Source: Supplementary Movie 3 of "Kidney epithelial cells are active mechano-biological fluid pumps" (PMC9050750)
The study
The authors grow kidney epithelial monolayers on a porous membrane in a microfluidic device that measures fluid flow across the layer and controls the pressure on its apical and basal sides, and they study how fluid transport and hydraulic pressure relate.

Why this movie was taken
To follow the ion pump Na+/K+ ATPase in living cells while pressure is changed. MDCK-II cells stably express SNAP-tagged Na+/K+ ATPase α-subunit, labelled with TMR-STAR dye (red). Each panel is a single confocal slice through the baso-lateral part of the layer. Three panels show consecutive conditions: left, no pressure gradient (ΔP = 0 Pa); middle, gradient applied (ΔP = 200 Pa, basal pressure higher than apical); right, gradient removed (ΔP = 0 Pa). Each panel has its own clock, from 0 to 21 min; images were taken 1 min apart. Red arrowheads were added by the authors to mark places of interest. Scale bar 10 µm.

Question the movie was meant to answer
Does the distribution or level of Na+/K+ ATPase in the cells depend on the pressure gradient across the layer, and if so, how and over what time?

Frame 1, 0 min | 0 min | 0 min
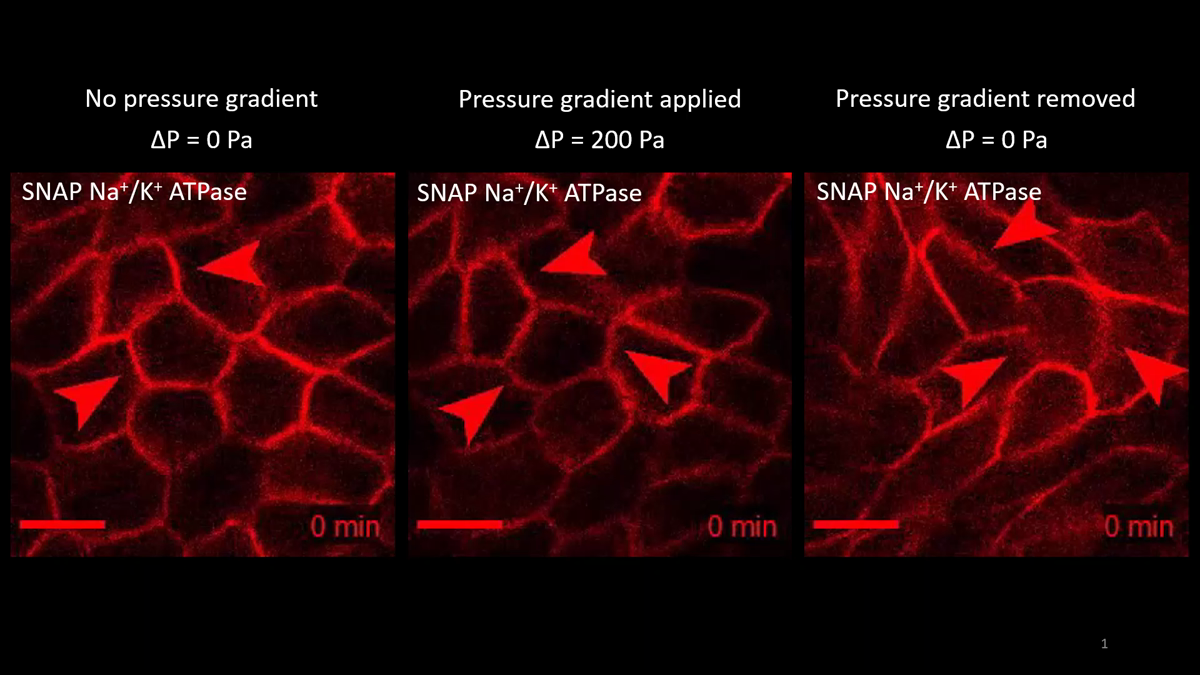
These MDCK-II cells form a sealed kidney epithelium that moves salt and water between its apical and basal sides. Na+/K+ ATPase in the baso-lateral membrane exports three Na+ for two K+ imported, and the resulting Na+ gradient powers solute transport, with water following by osmosis. In other work, such layers pump fluid from apical to basal, enough to lift domes off a solid base [PMC10690596], so higher basal pressure would oppose that flow. Pump number at the lateral membrane, set by delivery, endocytosis, anchoring to the ankyrin-spectrin skeleton and adhesion between pump β1 subunits of neighbouring cells [PMC5054689], is one way the cells could adjust transport. The experiment tests whether pressure changes it reversibly.

Without a gradient, the cells hold the pump at nearly continuous lateral contacts around polygonal outlines, with dark interiors, as expected of a polarized layer. At the start of the 200 Pa series, apparently in the same cells, the pump still outlines them. That whole field is dimmer, cell interiors as well as contacts, so brightness cannot be compared between the series and this is no sign of pump loss. At the start of the removal series, contacts are uneven: some carry sharp, strong signal, while those near the arrowheads are blurred or interrupted, with haze inside the adjoining cell. This could mean pump was lost from these contacts under pressure, but tilted membranes or a shifted focal plane could look similar, so recovery over time will be the better test.

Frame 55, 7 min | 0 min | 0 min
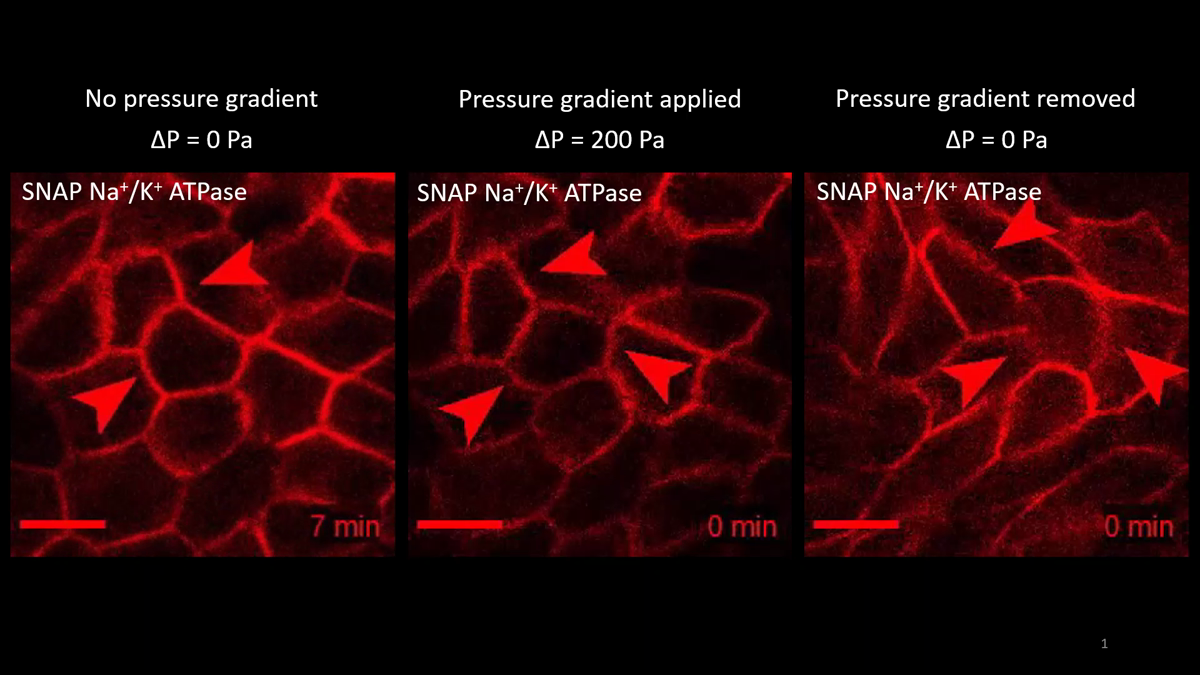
Without a pressure gradient, the monolayer keeps its Na+/K+ ATPase at the lateral membranes while the contacts themselves slowly remodel. Over 7 min the central cell goes from angular to rounder, yet the pump stays nearly continuous around it. Lateral Na+/K+ ATPase is probably anchored and replaced about as fast as it is internalized, while actomyosin tension and jostling neighbours reshape the borders; neither process is labelled here.

The pattern is not perfectly fixed: the upper border of the oval cell beside it fades and the cell below gains a broader, patchier side. These local changes could be membranes tilting or moving through the single slice, so a comparable change at one contact under pressure would not by itself show pump loss. The strong outlines surviving repeated imaging argue against rapid bleaching. The other two series are still at their 0 min images, so they say nothing yet about response or recovery.

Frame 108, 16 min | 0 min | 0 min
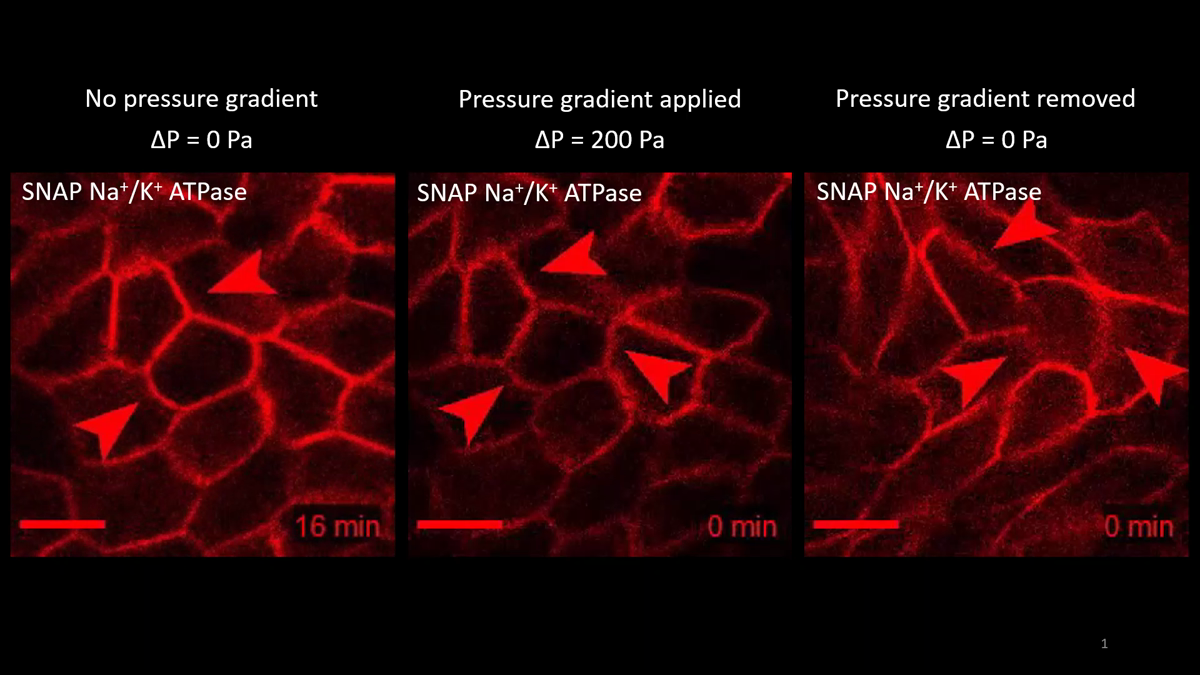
The unpressurized monolayer keeps its Na+/K+ ATPase at the lateral membranes through 16 min, even as individual contacts change shape. The clearest change is in the cell up and to the left of the central one: its long side contact is a broad, grainy band at 7 to 8 min, narrows by about 10 min, and is a thin, straight line by 16 min. Two apposed membranes that were slanted or folded through the slice have probably become upright and taut, perhaps under junctional actomyosin tension. Pump concentrating there is possible, but redistribution within the slice explains it more simply.

The central cell keeps an unbroken, fairly angular outline, so its earlier rounding was not a lasting trend, and its interior stays as dark as at the start. The cell below it, however, brightens diffusely inside by about a third, so signal can rise within one cell without any pressure, whether from internalized pump or from a slanting membrane entering the slice. A convincing pressure effect would therefore need sustained loss across several contacts together with rising intracellular signal. The other two series remain at 0 min.

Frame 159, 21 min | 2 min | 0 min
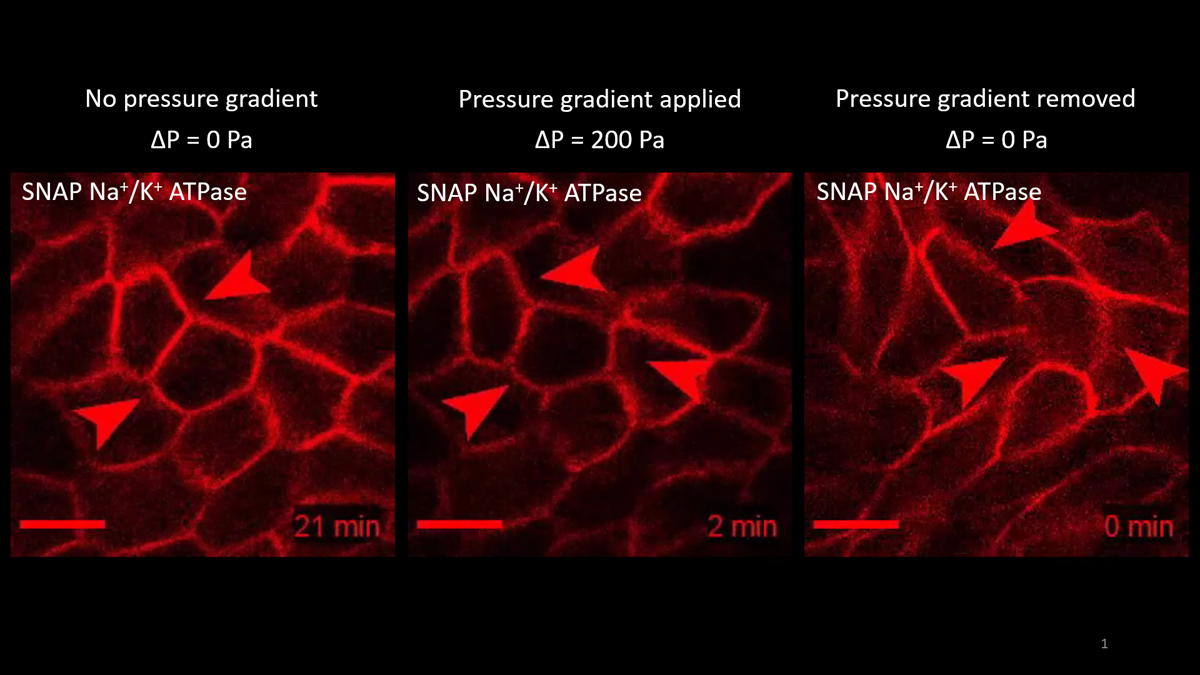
The unpressurized monolayer finishes its 21 min with Na+/K+ ATPase still lining most lateral contacts. Some borders right of and below the central cell have become broader or hazier, but there is no layer-wide loss, which sets the baseline for the pressure series.

In the first 2 min at 200 Pa, the cells keep the pump at their contacts and show no clear loss. The central cell's outline goes from grainy to smoother, but the unpressurized series smooths in the same way after its own first image, so that part is an imaging effect. Its right-hand contact narrows by about a fifth and its faint lower left corner fills in, while interiors stay dark. The weak corner at 0 min was therefore not the start of steady pump loss. Basal pressure may be lifting or stretching the layer, so that tilted membranes stand upright or a different level enters the slice; local pump clustering is less likely but not excluded. Mechanical deformation can occur within seconds, whereas substantial endocytic removal usually takes many minutes, so a trafficking response could still follow. The removal series remains at 0 min.

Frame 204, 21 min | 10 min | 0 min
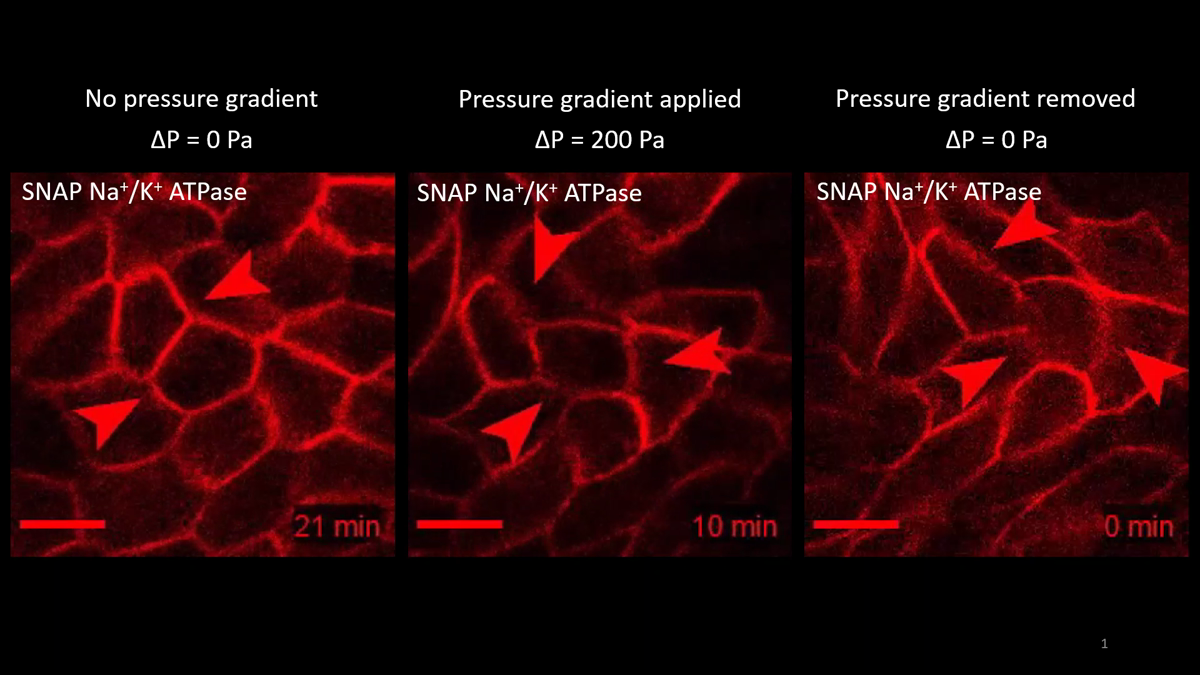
Under sustained basal pressure, the cells lose sharp Na+/K+ ATPase from one border while gaining it at others, and signal inside the central cell begins to rise. The oval cell's upper right border, beside an arrowhead, is dim and grainy by about 5 min, breaks up at 7 min and is a diffuse strip by 8 to 10 min. By 10 min the central cell's lower left corner is also weak. Over the same minutes the contact these two cells share strengthens by about a third, to a peak at 5 to 7 min, and is still strong at 10 min though thin at its lower end. The cell below gains a thicker, stronger right-hand border as the central cell becomes more rectangular.

Bleaching should not spare or strengthen borders, so it cannot explain the pattern. The central cell's interior brightens by about half, while the oval cell's interior and the field as a whole stay level. A delay of several minutes and a rising internal signal would fit endocytosis after loosened anchoring to the spectrin skeleton. However, slow bulging could tilt some membranes, steepen others and bring a slanted or basal surface into the slice, and one unpressurized cell also brightened inside. Persistence and spread to more contacts would strengthen the case for pump redistribution.

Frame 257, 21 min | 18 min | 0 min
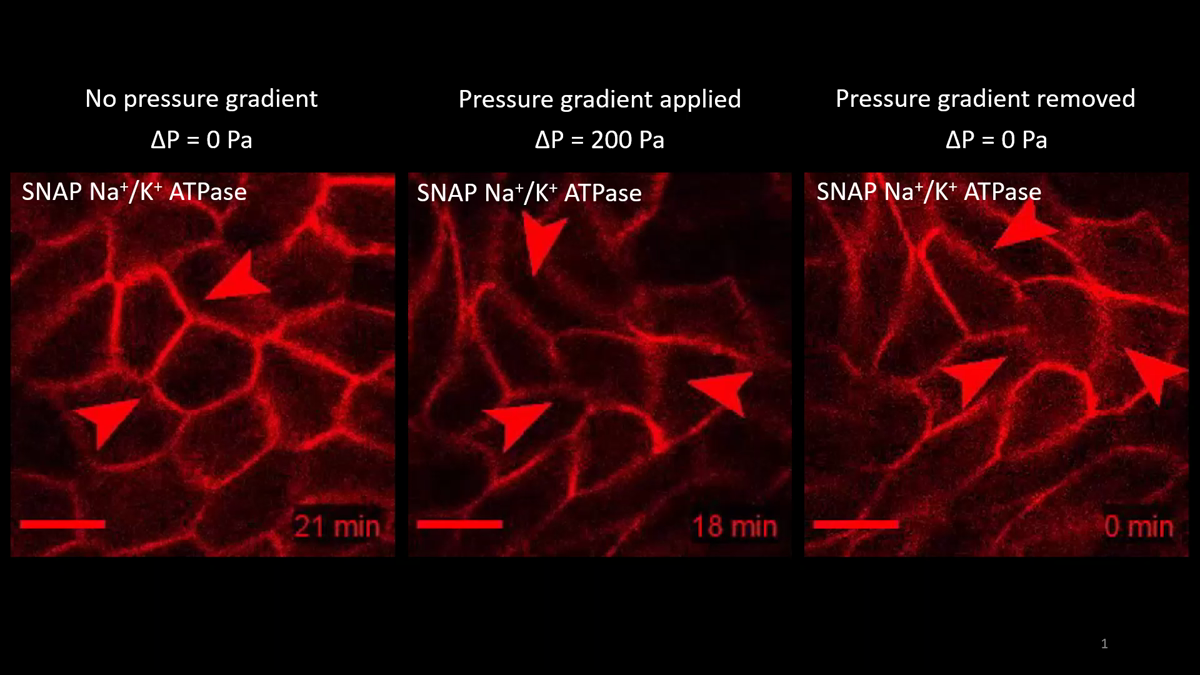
Under continued basal pressure, the central cell loses sharp Na+/K+ ATPase from more of its contacts while diffuse signal builds inside it. The contact it shares with the oval cell fades steadily, to about half its 10 min brightness by 18 min, and is now faint and broken. Its right-hand contact dims more gently and then broadens into a weak band after about 16 min. Its lower left corner stays weak, and the oval cell's upper right border is still a diffuse strip.

The top border of the central cell stays sharp and the arch of the cell below becomes sharper and brighter, arguing against uniform bleaching or defocus. The central cell's interior is now well over half again as bright as at the start of pressure, with no distinct vesicles resolved, while the oval cell's interior does not rise. Pump may be leaving the membrane for nearby vesicles too small to see, which would reduce transport capacity. However, broad bands and a hazy interior also fit membranes tilting as cells deform, and the oval cell has become visibly longer under pressure. The pattern now resembles the 0 min removal image, suggesting the changes carry over into that series.

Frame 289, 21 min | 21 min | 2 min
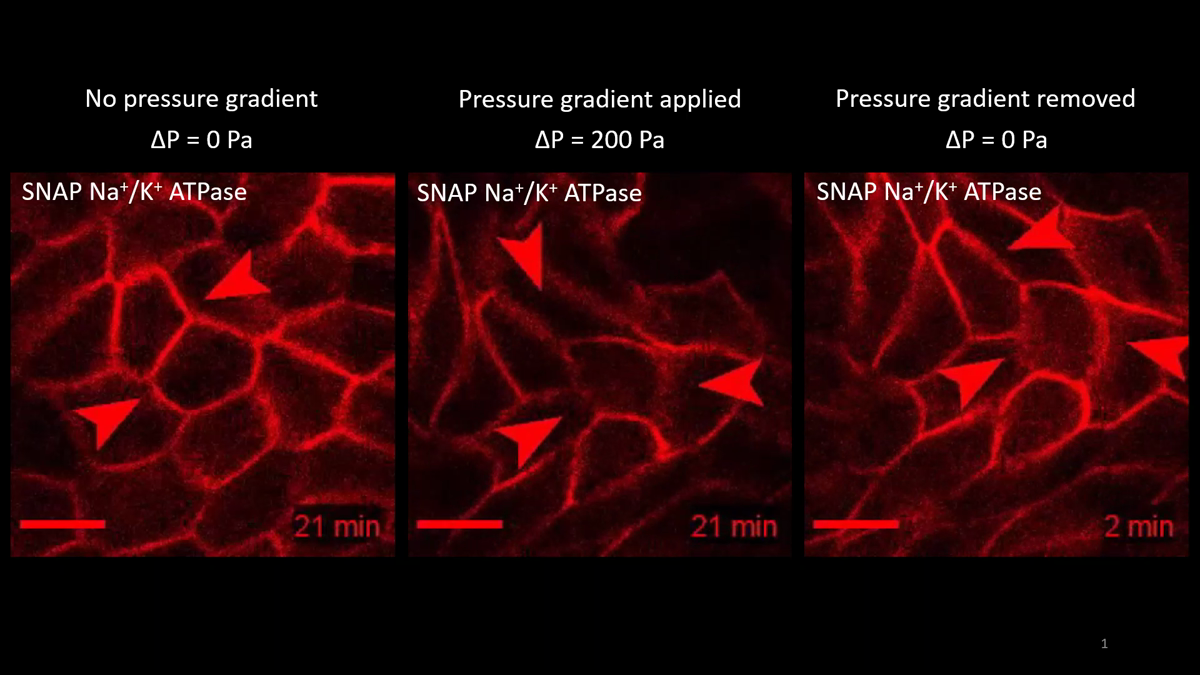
Releasing the pressure lets the cells begin restoring sharp Na+/K+ ATPase borders within 2 min, faster than those borders were lost. Under 200 Pa, the loss holds to 21 min: the central cell's right-hand contact stays a weak, broad band, its lower left corner remains open, and the contact shared with the oval cell fades to little more than a third of its peak. The central cell's interior climbs to more than twice its brightness at the start of pressure. Its top border and the arch below are sharper and stronger than before, so the loss remains selective.

After removal, the oval cell's upper right border tightens from a diffuse strip into a clear line by 2 min, and the central cell's left side becomes easier to trace. Its right-hand contact is stronger but still broad, its lower left corner is incomplete, and its interior is as hazy as at release.

Such speed rules out new pump synthesis as the main source. Membranes springing upright as the load lifts is the simplest explanation; reinsertion of pump from nearby vesicles could contribute, though the unchanged haze gives no sign of it yet. Slower recovery at the remaining contacts would point more toward trafficking or re-anchoring, though slow relaxation of cell shape could also do this.

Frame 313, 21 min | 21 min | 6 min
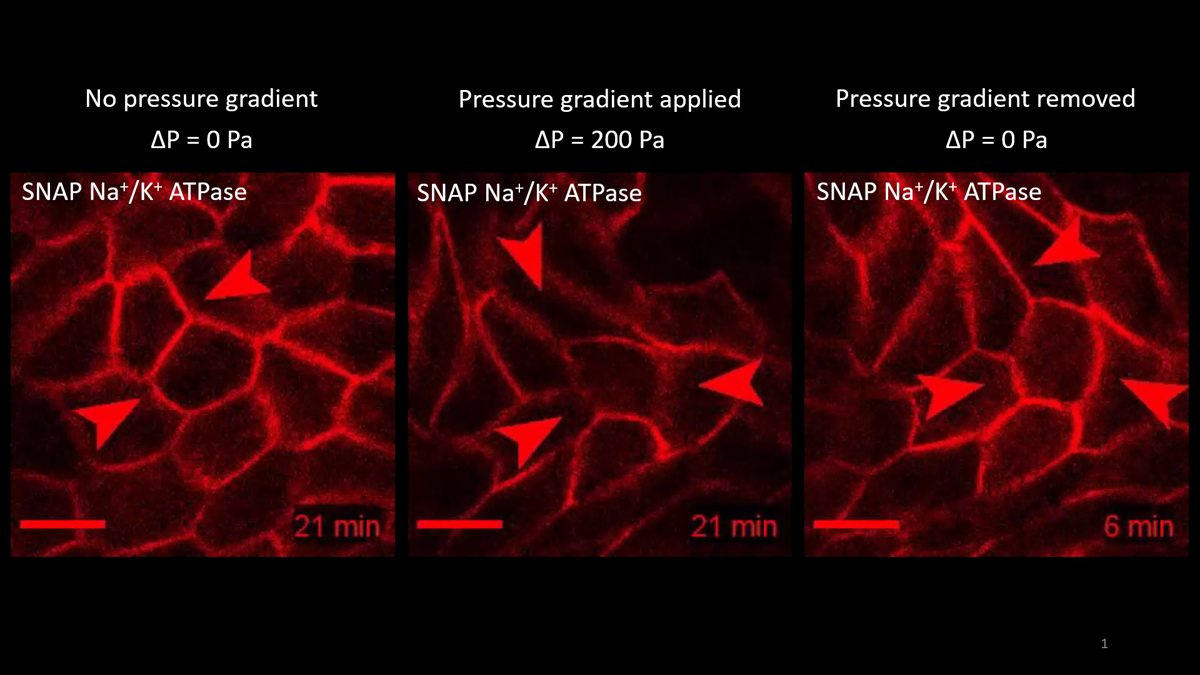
After release, the cells around the central one keep rebuilding sharp Na+/K+ ATPase borders, closing within about 6 min gaps that opened over much of the 21 min of pressure. Recovery is staged: the oval cell's upper right border becomes a thin, straight line by about 4 min, the central cell's right-hand contact narrows from a broad band into a stronger, continuous line over 4 to 6 min, and its open lower left corner closes by 5 to 6 min. Its outline can now be followed all the way round, but the upper part of its left side is still a broad, weak band, and its interior has cleared by only about a tenth.

A band condensing into a line fits slanted membranes becoming upright as the cell relaxes, but vesicles returning pump and re-anchoring to the skeleton could act over the same minutes. Borders sharpen well before the haze clears, so any internal pool is not the evident source of the returning signal. Recovery is not uniform: the oval cell's left border turns grainier and the lower edge of the cell below fades. This favours some change of shape through the slice, so restored outlines do not by themselves prove more pump at the surface.

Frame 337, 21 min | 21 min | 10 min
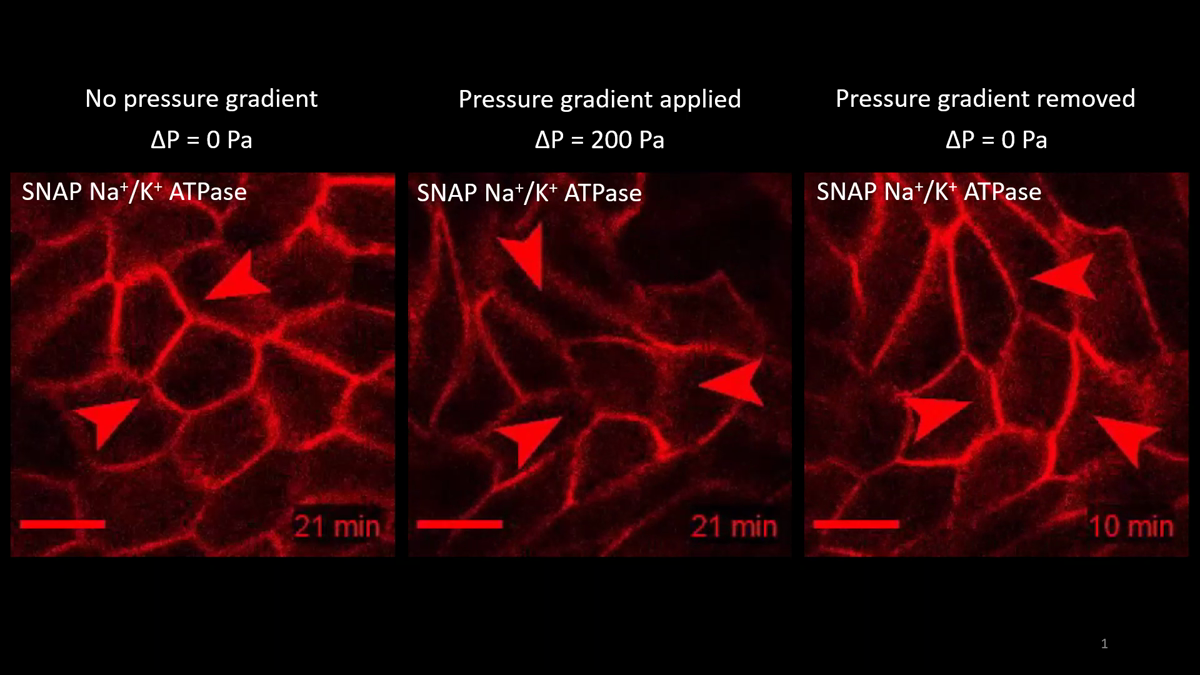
The cells keep the recovered Na+/K+ ATPase borders through 10 min after release and continue to change shape, so the restoration is not a brief rebound. The central cell goes from rounded to narrower and longer, its two side contacts straightening into strong, continuous lines while its interior haze thins. The oval cell's left border, grainy and broad at 6 min, condenses progressively into a sharp line by 9 to 10 min, so its earlier fading was transient.

Other contacts weaken over the same minutes: the central cell's top border and the oval cell's upper right border become thinner and patchier, and the contact running right from the central cell's upper corner spreads into haze. Opposite changes on borders of the same cell suggest that tension and membrane tilt are shifting as the layer relaxes, probably through actomyosin. Local pump delivery or re-anchoring could strengthen particular contacts, but one slice cannot show whether total surface pump has risen.

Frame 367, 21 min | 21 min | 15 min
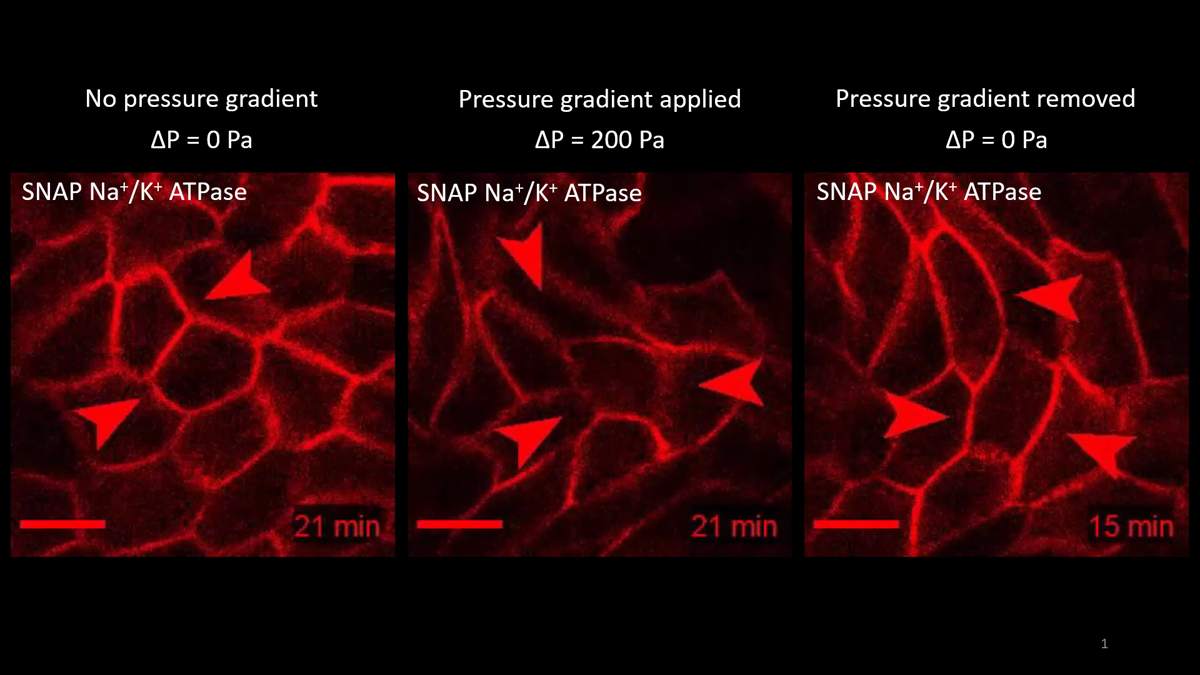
Fifteen minutes after release, the cells still hold Na+/K+ ATPase at the contacts that pressure had blurred, while signal shifts between neighbouring borders. The oval cell's upper right border, thin and patchy at 10 min, thickens steadily into a smooth, continuous curve by 13 to 15 min, so its weakening was transient. The central cell keeps strong side contacts, but its top border thins until it is barely traceable, and its border with the cell below spreads from a line into a grainy band from about 13 min.

The cell below shows the same exchange at one corner: its left side strengthens as the contact running outward from that corner thins. Bleaching would not strengthen some borders, and pump delivery alone does not explain this pairing. Actomyosin tension probably keeps elongated sides upright while end walls tilt through the slice, although local trafficking could add to it. The central cell's interior has stopped clearing: it began the pressure series darker inside than the oval cell and is now slightly brighter. Some diffuse signal therefore outlasts the restored side contacts, whether as internal pump or as slanting end walls.

